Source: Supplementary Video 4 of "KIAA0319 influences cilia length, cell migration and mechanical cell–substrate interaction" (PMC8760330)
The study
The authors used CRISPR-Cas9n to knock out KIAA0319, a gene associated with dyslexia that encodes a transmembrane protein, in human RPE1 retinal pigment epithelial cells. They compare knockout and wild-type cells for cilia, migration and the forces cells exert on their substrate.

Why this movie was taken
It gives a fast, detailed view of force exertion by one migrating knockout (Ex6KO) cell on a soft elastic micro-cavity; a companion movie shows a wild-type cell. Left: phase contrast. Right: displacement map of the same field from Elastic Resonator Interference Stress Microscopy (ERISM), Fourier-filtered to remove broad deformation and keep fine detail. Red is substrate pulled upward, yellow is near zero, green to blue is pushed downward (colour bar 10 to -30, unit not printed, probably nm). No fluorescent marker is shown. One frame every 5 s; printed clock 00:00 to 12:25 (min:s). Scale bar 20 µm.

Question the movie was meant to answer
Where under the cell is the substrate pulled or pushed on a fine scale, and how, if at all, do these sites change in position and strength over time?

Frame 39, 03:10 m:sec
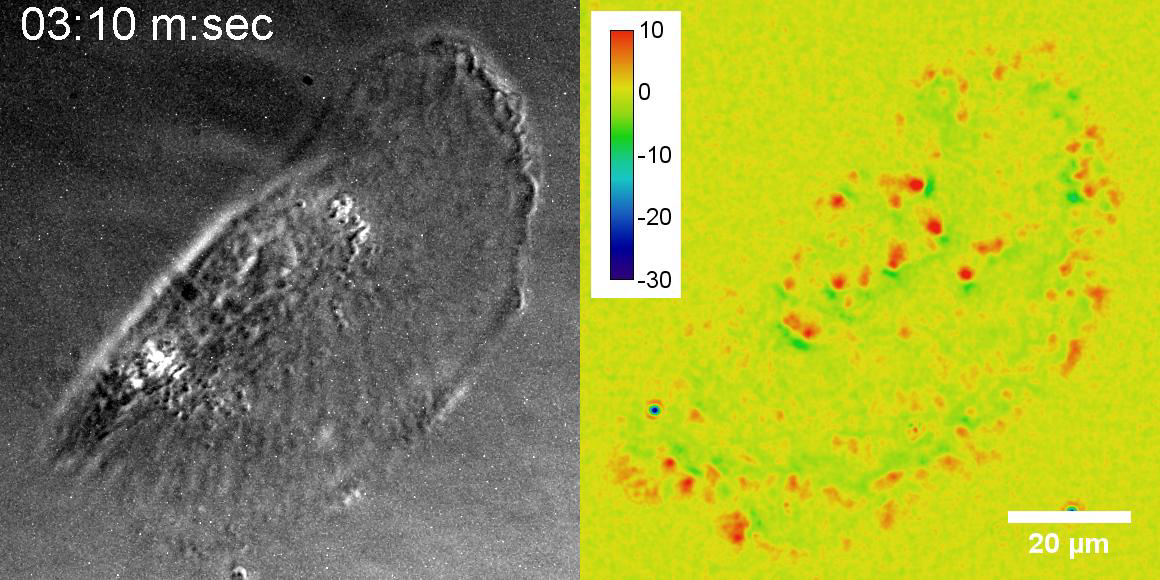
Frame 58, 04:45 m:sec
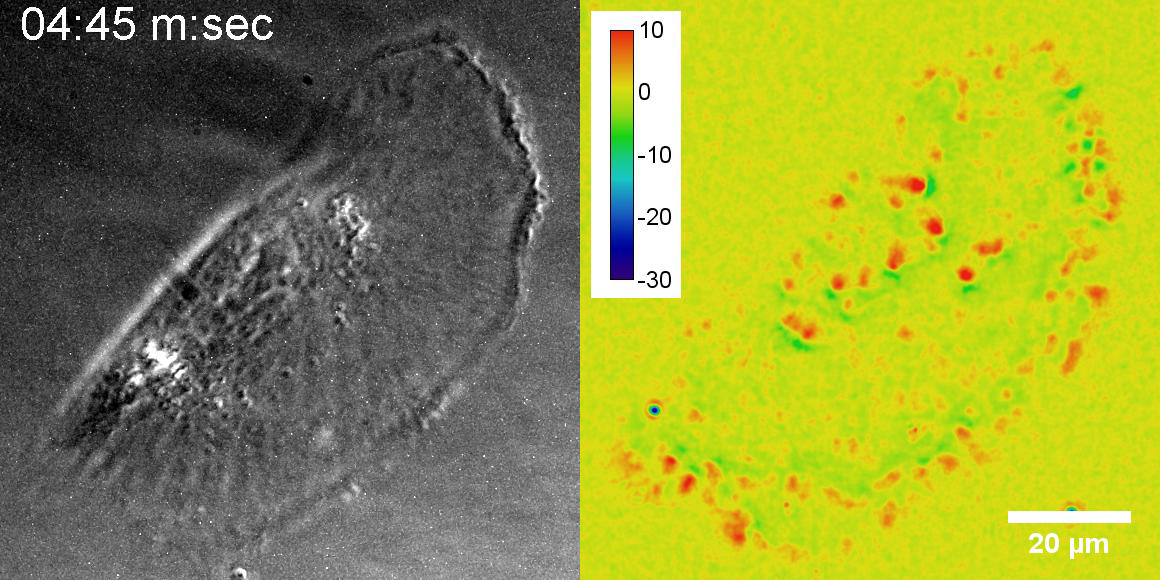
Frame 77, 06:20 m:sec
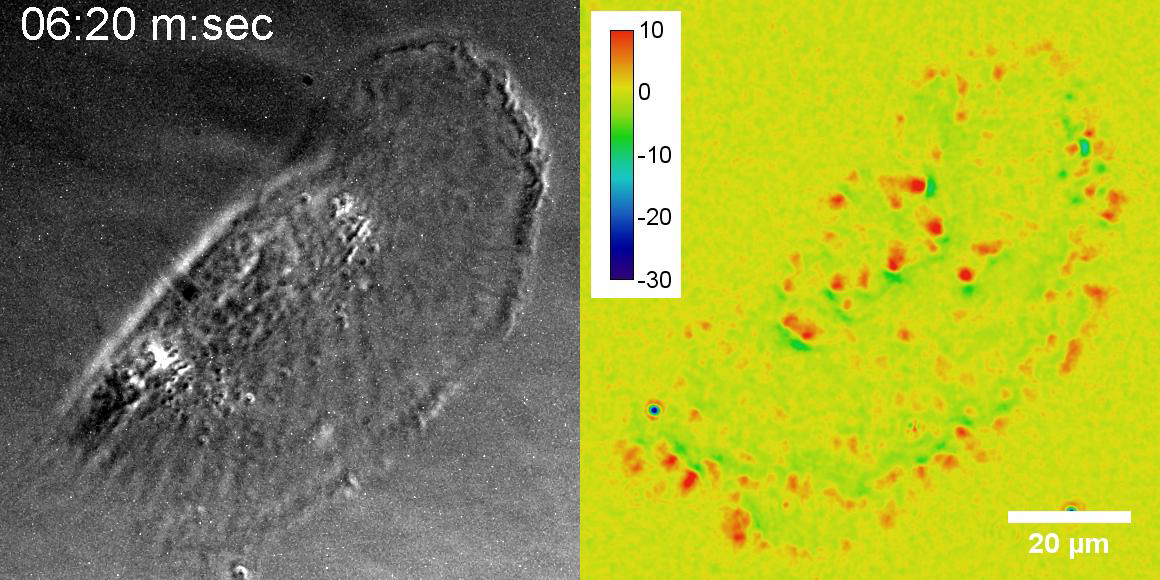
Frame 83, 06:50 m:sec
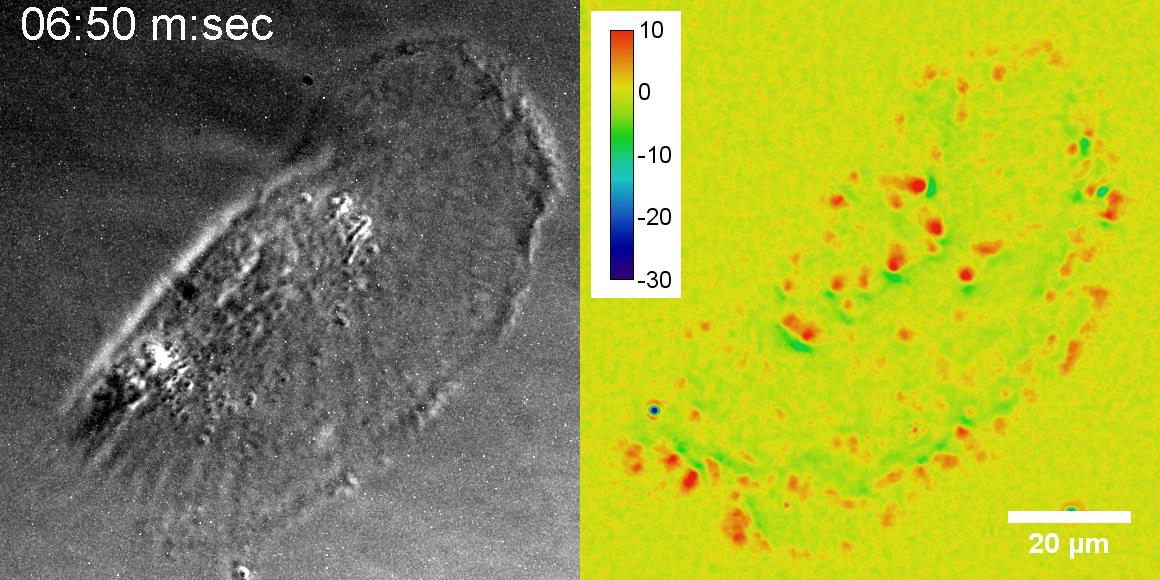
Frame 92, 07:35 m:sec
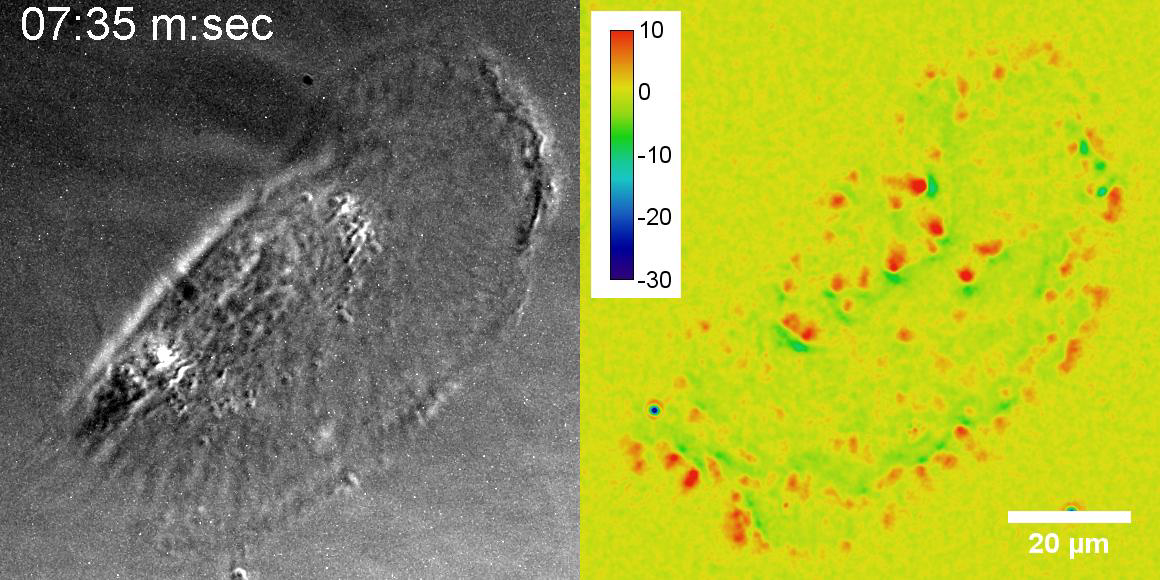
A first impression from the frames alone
Downward pushes take turns at fixed neighbouring spots, then the whole row shuts down. Frames: discrete pushes appear weakly from about 02:00 and strengthen from 04:00. The deepest focus passes between neighbouring fixed spots at about 05:00, 06:00-06:40, 07:20 and 08:40, reaching about -10. They then fade from about 09:20 and are nearly gone by 11:35. Several are ringed by small pulls, and no single pull rises with them; the lowest often pairs with one outer pull. Established: podosomes give central pushes ringed by pulls, and tilting adhesions give one-sided pairs. Inference: the row may mix two kinds of site, one podosome-like, which would be notable in an epithelial cell. The switching could mean they share a limited pool of actin or tension.

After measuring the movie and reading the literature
Brief pushing spots behind a knockout cell's front
In one cell lacking KIAA0319, a row of micrometre-sized spots behind the advancing edge pressed down on the soft surface for several minutes and then faded, but the spots did not clearly take turns and most rose together with a pull on one side.

In one migrating RPE1 cell lacking KIAA0319, small spots just behind the ruffling upper front press into the substrate, then stop. No actin or vinculin was imaged while they were active, so what they are is not proved.

The pushes are real. They reach 8 to 13 units below neutral against a trace noise of 0.25, with no repeated frames and about a pixel of drift. Of 16 tracked pushes, 10 stay within a micrometre of their start; one late track shifts 2.5 um. The row is nearly absent at the start, strongest at about 08:30-09:00, and under 1% of maximum by about 12:00.

Taking turns is not established. Two of seven neighbouring pairs are negatively related, the rest are not, and overlap among the three main sites is what chance gives. None of six wild-type pairs passes the same test. Summed push varies many-fold, which argues against a fixed shared pool. An inner-to-outer order as the edge advances some 6 um is suggestive only (p=0.06-0.18).

The site types are only partly as proposed. Four of seven sites scale strongly with one outward pull, as tilting adhesions would, and two more do so weakly, against the claim that no single pull rises with them. Sites in the row have pulls on more sides than other pushes in the cell, but in none of six sites does a ring of pulls deepen with the push. That weakens the podosome-like reading of A and C. The filter makes symmetric rings of 2-13% if soft and up to 38% if hard; it cannot explain one-sided pulls, but could create weak rings.

The source paper already reports podosome-like oscillating pushes in both genotypes, rarer in the knockout, and focal-adhesion push-pull pairs. It does not describe this row. What appears to be this cell is shown after fixation without podosome-like structures, and push forces were analysed only where the final stain showed an actin dot. In myeloid cells, podosomes are known to form at the front of a cluster and dissolve behind as the edge advances, and neighbours are usually positively correlated.

So this is a new case of a known kind, in one cell. Its modest value is a caution: pushing sites may last only minutes, so end-point staining could miss them. Live actin and vinculin imaging with unfiltered maps, in several knockout and wild-type cells, would decide.

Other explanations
1. All sites are tilting adhesions: about 35%. For: 4 of 7 sites couple strongly and 2 more weakly to single pulls; no site gains a ring. Against: C and G lack a steady partner, and these pushes come and go in one to a few minutes, while the paper describes leading-edge adhesions as stationary with steady force.
2. Competition for a shared actin or tension pool (reader's idea): about 5%. For: A-C and B-C negative. Against: overlap at chance; A-B not negative; summed push varies many-fold; WT pairs show 0 of 6.
3. Ruffles pressing down, or optical cross-talk: about 5%. For: ruffles sweep rearwards over the sites; B has r=-0.60 with local phase at one lag. Against: A and C show the opposite sign at that lag, and ruffling continues after the row fades.
4. Filter ringing: about 5%. The Methods give an FFT band-pass (0.6 per um cut-off for the force analysis). The defect's ring is 9%. Simulated soft filters give 2-13%, but a hard cut-off could give up to 38%, so the filter could make a ring of weak pulls. It makes symmetric rings, so it cannot make the one-sided changes. Unfiltered maps are not available for this movie.

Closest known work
PMC8760330 (source, opened): same structure class and cell line; it does not report pushes in this KO cell or their appearance and loss.
PMC3037472 (opened, nearest outside): review of myeloid cells; podosomes sit at the lamellipodium-lamella border, form at the front of a cluster and disassemble at its back as the edge advances. Same place and renewal rule; different cell type, no force maps in the passages read.
PMC10202956 (opened): dendritic-cell podosome neighbours are strongly correlated, and anticorrelation does not appear in experiments. It differs from the two negative pairs here, which are themselves weak.
PMC8196160 (opened): interference force maps of macrophage podosomes with fluctuating pushes; no neighbour coupling in passages found.
PMC9189428, PMC5062568: abstracts only.
Left as new: a few-minute row of pushes, switched on and off behind the advancing edge, in one KIAA0319-knockout RPE1 cell.

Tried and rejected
Strict turn-taking (p=0.37). Constant total push. Common coupling to ruffle phase signal. WT turn-taking (0 of 6 pairs below p=0.05; lowest r=-0.31, p=0.055). A pull ring deepening with the push (0 of 6 sites). Ringing as source of one-sided pulls. My earlier tracking used a small search window and was replaced by a check. WT scale bar of 18 px in a check was wrong; 122 px, read from the picture, was used. S6 cell 1 values in a check are contaminated by the colour bar. KO and WT track lifetimes used different thresholds and are not compared.

